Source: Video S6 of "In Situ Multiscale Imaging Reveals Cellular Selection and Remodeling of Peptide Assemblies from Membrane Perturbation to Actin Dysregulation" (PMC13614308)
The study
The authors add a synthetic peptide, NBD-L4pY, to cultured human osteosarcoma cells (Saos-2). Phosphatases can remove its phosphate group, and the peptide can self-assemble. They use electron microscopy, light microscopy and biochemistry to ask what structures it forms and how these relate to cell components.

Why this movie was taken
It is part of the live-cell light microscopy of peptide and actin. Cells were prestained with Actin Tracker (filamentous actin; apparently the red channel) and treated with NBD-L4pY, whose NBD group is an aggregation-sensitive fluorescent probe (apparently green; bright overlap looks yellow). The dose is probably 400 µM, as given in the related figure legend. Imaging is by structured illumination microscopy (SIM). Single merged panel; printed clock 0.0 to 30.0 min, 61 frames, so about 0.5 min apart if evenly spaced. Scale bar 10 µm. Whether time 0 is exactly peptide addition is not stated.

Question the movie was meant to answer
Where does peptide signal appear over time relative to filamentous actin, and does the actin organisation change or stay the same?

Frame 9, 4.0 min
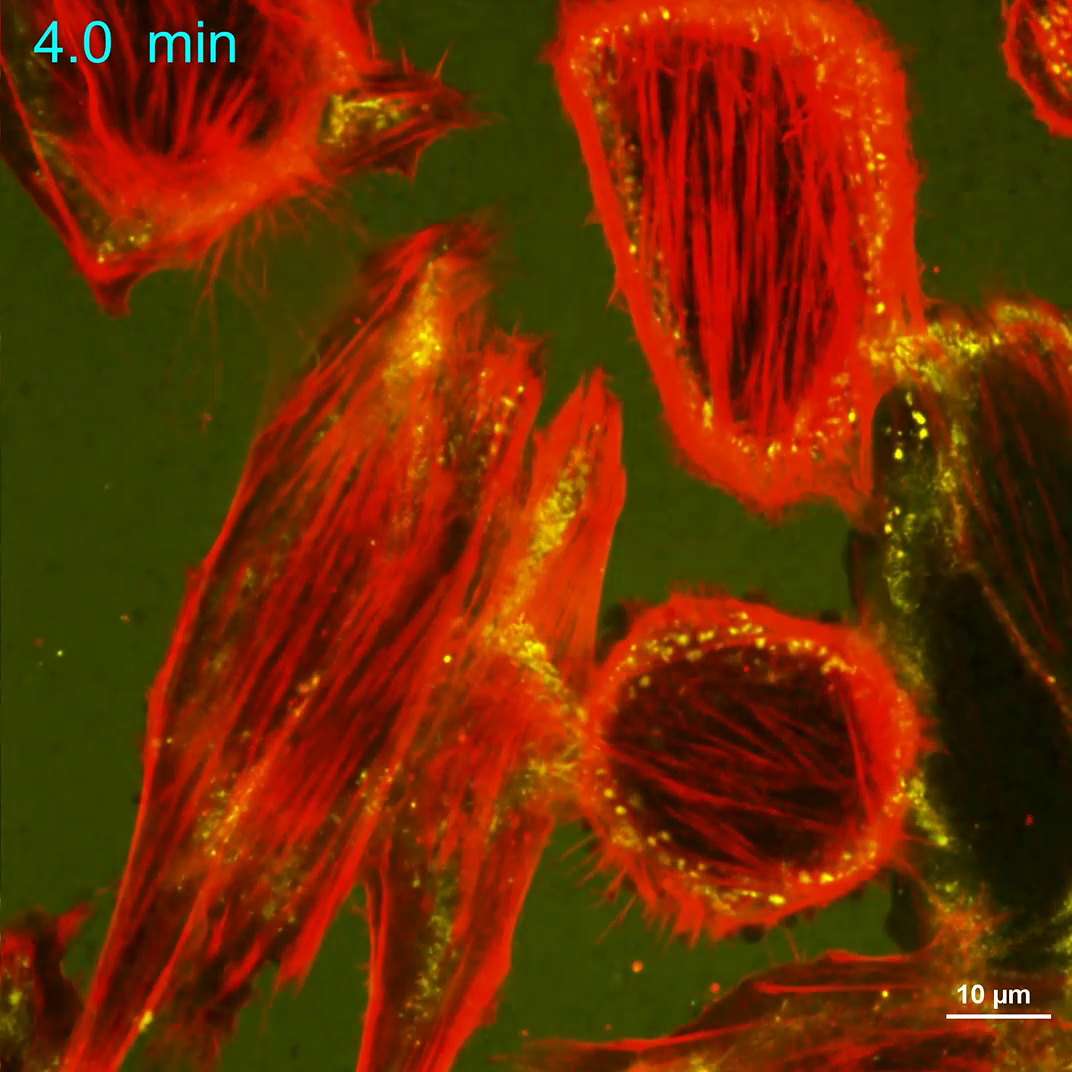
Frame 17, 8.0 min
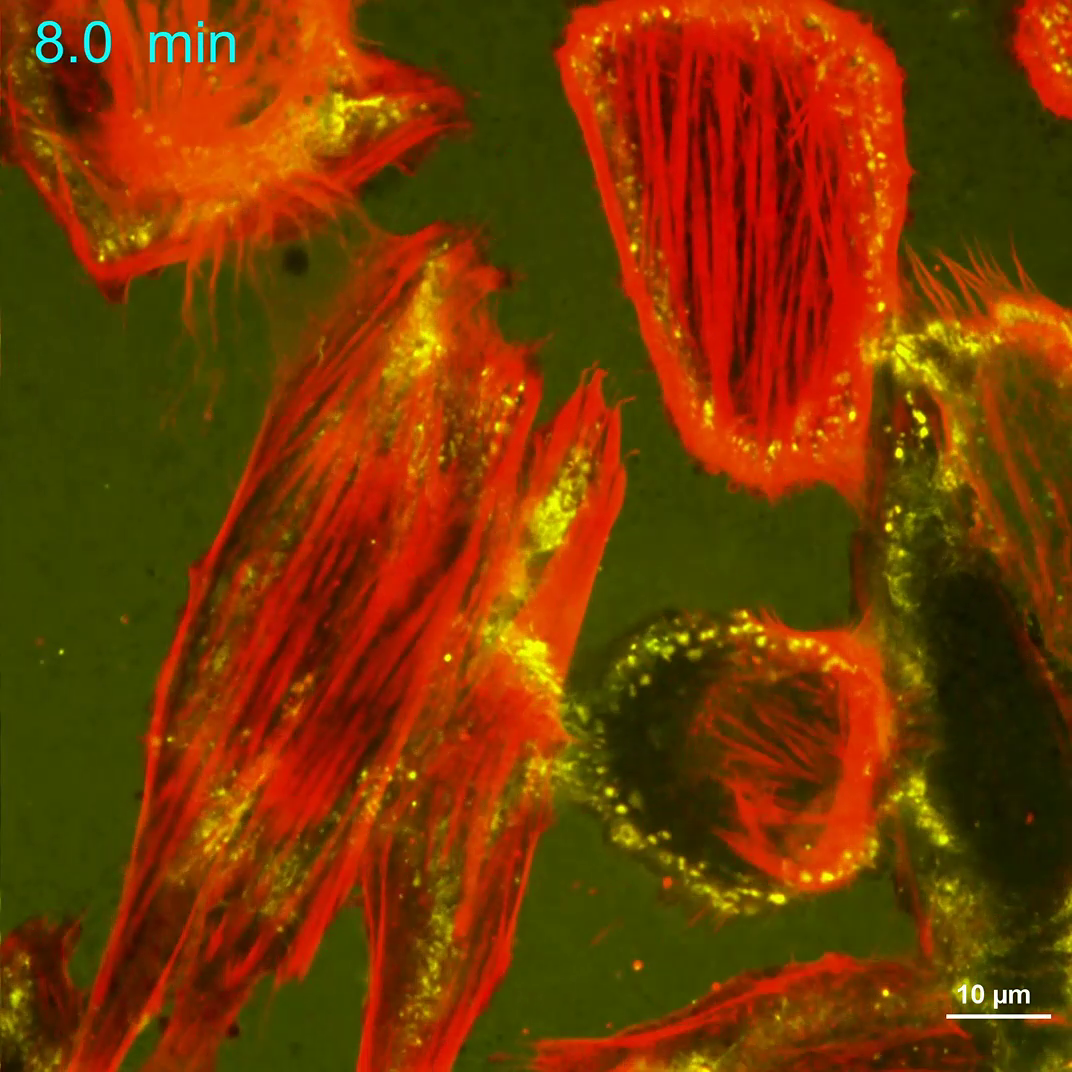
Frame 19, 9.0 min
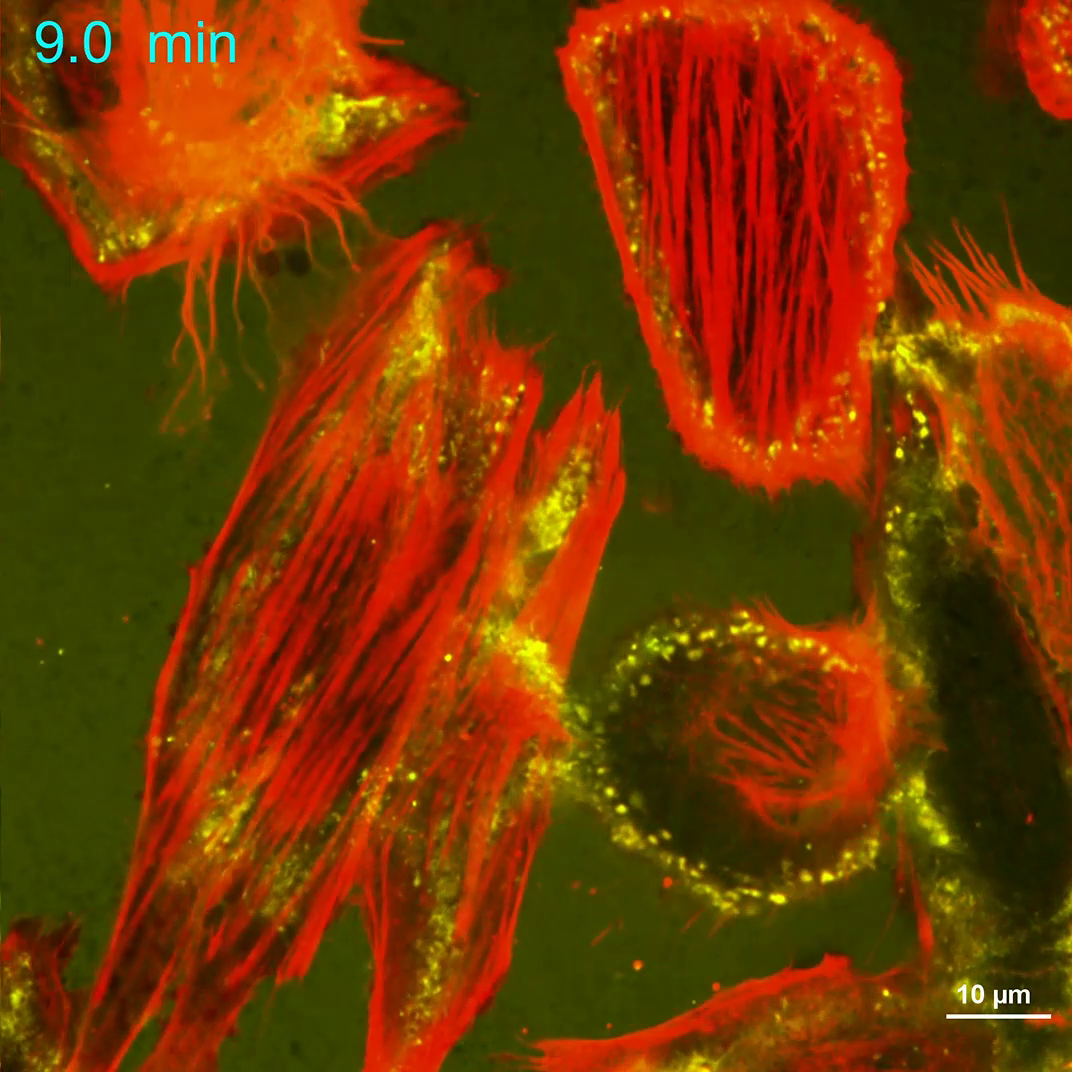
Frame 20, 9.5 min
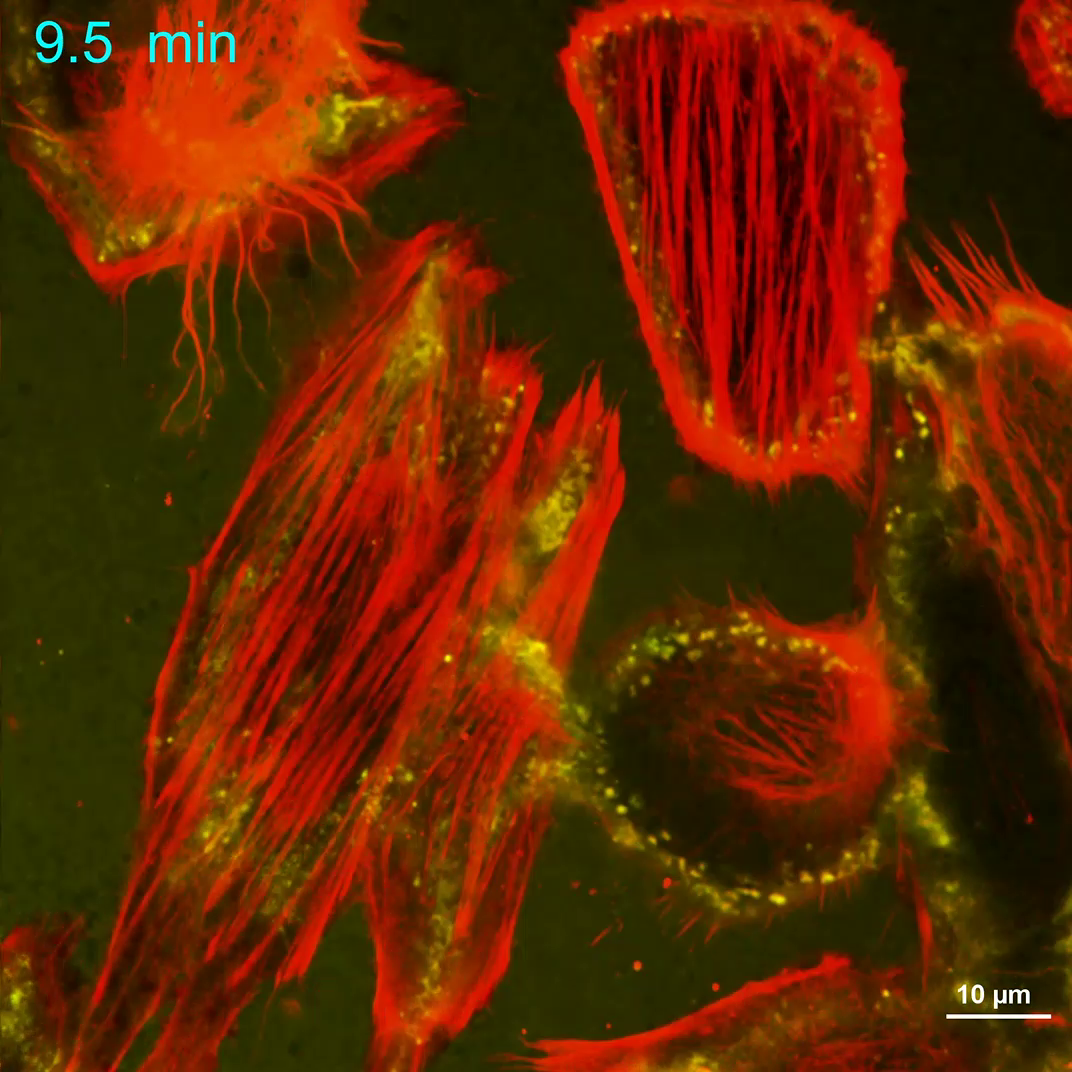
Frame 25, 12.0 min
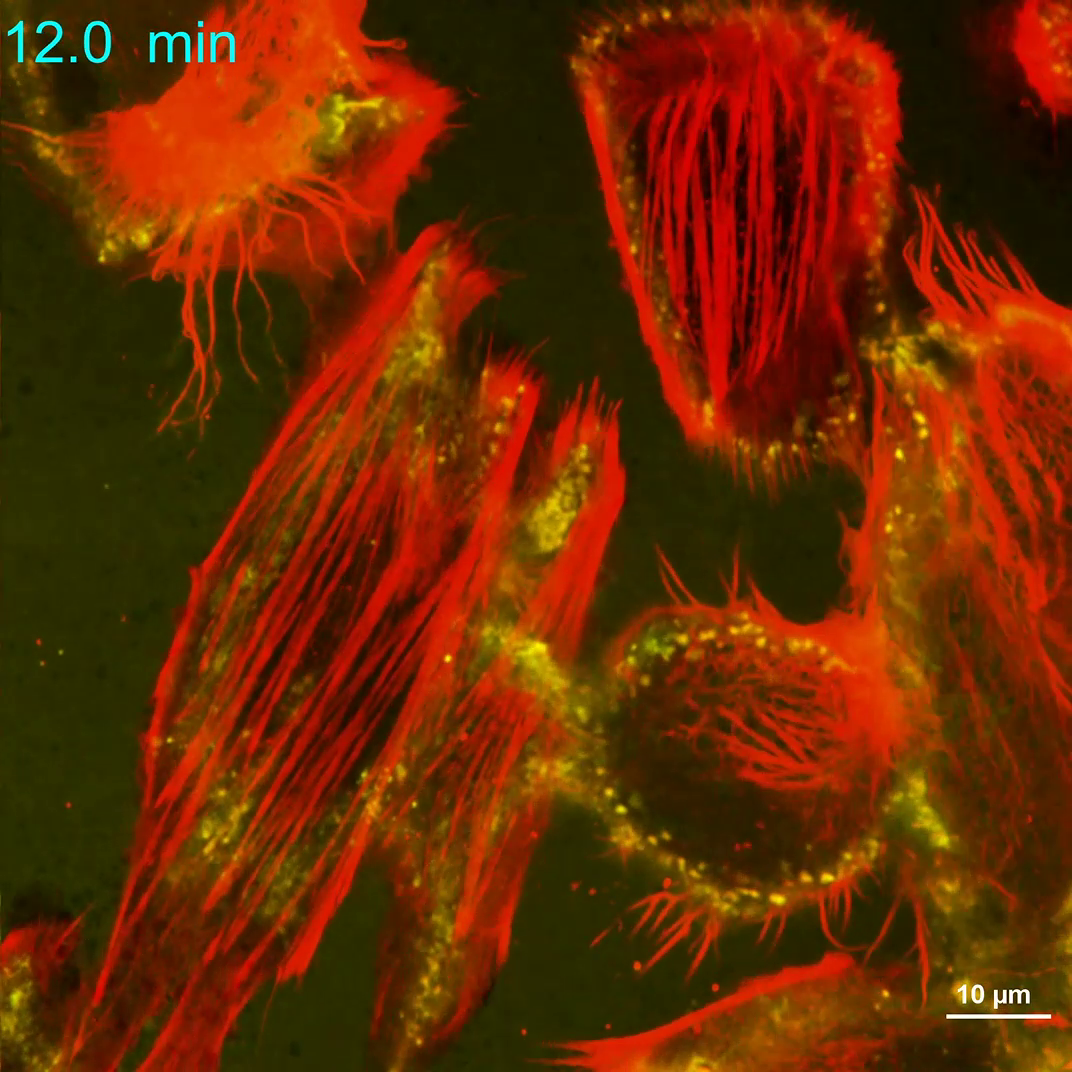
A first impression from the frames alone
NBD puncta form a spaced, radially oriented ring at the base of spikes, like an adhesion pattern. Seen: puncta lie in a row a small, fairly constant distance inside the margin, some elongated toward the edge, some near spike bases, and they never move when actin recoils. Established: focal adhesions have this peripheral, radial, substrate-fixed arrangement. Inference: assemblies may nucleate at or beside ventral adhesions, or in the narrow cleft between cell and glass where dephosphorylated peptide cannot diffuse away. Either would connect deposits with later loss of anchorage without any binding to F-actin.

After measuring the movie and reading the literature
Peptide specks stay put when actin pulls away
In three cells of one movie, most of the peptide specks that appeared within minutes of the start stayed in place while the actin skeleton pulled away or vanished around them; they did not point outward like spokes, as first thought, and whether they sit on the adhesion sites of the cell was not tested.

First, what is missing. No movie carries an adhesion marker, depth information or a phosphatase inhibitor, and the main figures of this experiment could not be opened. The adhesion reading therefore stays untested.

What is seen is solid but narrow. In one movie, peptide gathers in minutes as specks about 1.0 by 0.6 µm in a band a few micrometres inside the edge of two cells (median 4.6 µm, IQR 3.2-5.8 and 3.6-5.8). In three of three regions, one per cell, most specks stayed put: 81-91% and 74-92% were re-found over frames 4-61 in the two ring cells and 54-86% at the elongated tip, against 10-17% for shifted positions. Meanwhile the actin edge of the rounded cell moved about 13 µm, and red signal at the tip nearly vanished. Drift was negligible.

The claimed radial order is not there. Orientation leans tangential in both ring cells, although synthetic radial specks were detected; merging of neighbours contributes to that lean. Spacing is regular in one cell of two. Specks are not concentrated at fibre ends, though that test had no positive control. An exploratory result is that elongated specks lie along local actin at the tip and in six of eight other regions, uncorrected; in most rim regions actin and margin run the same way, so only the elongated cell is a clean case. Yellow does not mean overlap, since peptide alone looks yellow.

In two of two cells, specks were near plateau while the cell centre was dark. That favours deposition at the membrane before bulk filling, but the measure is one central box in one plane, and its later values are unreliable. I infer membrane deposition near the rim, perhaps in the ventral cleft, at about 50%; cortical intracellular or invaginated deposits, the authors' view, remain at about 25%, adhesions at about 20%. Phosphatase-bearing vesicles form peptide dots with no adhesions, so adhesions are not required.

Similar bands appear by eye in S5 and S7, again without significant radial order; immobility was not measured there. S4 is too coarse.

The paper already reports the rim, deposits between stress fibres, radiating patterns in some cells and vinculin loss. Some cells in Figure S9 do look radial. What seems left as new is the measured immobility during actin recoil. Paxillin or vinculin with NBD in TIRF, with and without a phosphatase inhibitor, would decide.

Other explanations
1. Specks on or beside focal adhesions (about 20%), untested for want of a marker.
   For: size, immobility, peripheral band, fibre-parallel elongation in the elongated cell; vinculin lost over 5-15 min in the paper; radial streaks in some S9 cells.
   Against: 0 of 2 ring cells radial here and 0 of 2 in S5 and S7; no concentration at fibre ends.
2. Cortical intracellular assemblies, invaginations or stalled vesicles (about 25%; includes the authors' reading).
   For: filaments at invaginations by 2 min; authors' 'intracellular peptide rim'.
   Against: not carried by recoiling actin. Tethered structures remain possible.
3. Peptide fills gaps between stress fibres (the authors' statement; compatible with either view above). Fits fibre-parallel shape; does not say why specks stay when fibres leave.
4. Artefact of display, drift or compression (under 5%) for position and immobility. Compression and merging could still affect orientation values.

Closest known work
- Nearest opened: PMC13614308 (source). Same: peptide rim, between-fibre deposits, radiating pattern in some cells, vinculin loss. Left as new: measured immobility of specks during actin recoil (3 regions, 3 cells) and the exploratory orientation data.
- PMC13013439 (opened, passages only). Same: growing peptide dots on phosphatase-bearing vesicles through co-accumulation of enzyme and assemblies. Differs: synthetic vesicles, no cytoskeleton or glass.
- PMC6940367 (abstract only): ventral particle uptake, forces strongest at the periphery. Differs: virus and nanoparticles on the substrate.
- PMC6586821 (abstract only): ALP-dependent membrane anchoring. Differs: lipid-DNA probe.
- PMC8432882 (abstract only): method to correlate adhesions with stress fibres.

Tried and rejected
- Radial orientation: blob axes and ring tangent (mean 34-39 degrees from tangent), peak moments and margin normal (51-54 degrees from radial, but its spike control was weak), then with a synthetic control. No radial excess in any.
- Raised red at specks dropped as actin overlap: peptide alone adds red.
- Ring alignment to the local red axis is ambiguous where cortical actin is tangential; by sector, 6 of 8 regions P<0.05 uncorrected. Against interior fibres in the rounded cell: bottom +0.46, left +0.31, top -0.09.
- Fibre-end enrichment: none; no positive control.
- Not run: inward spread, spike-base distance, perimeter-corrected density, immobility in S5 and S7.

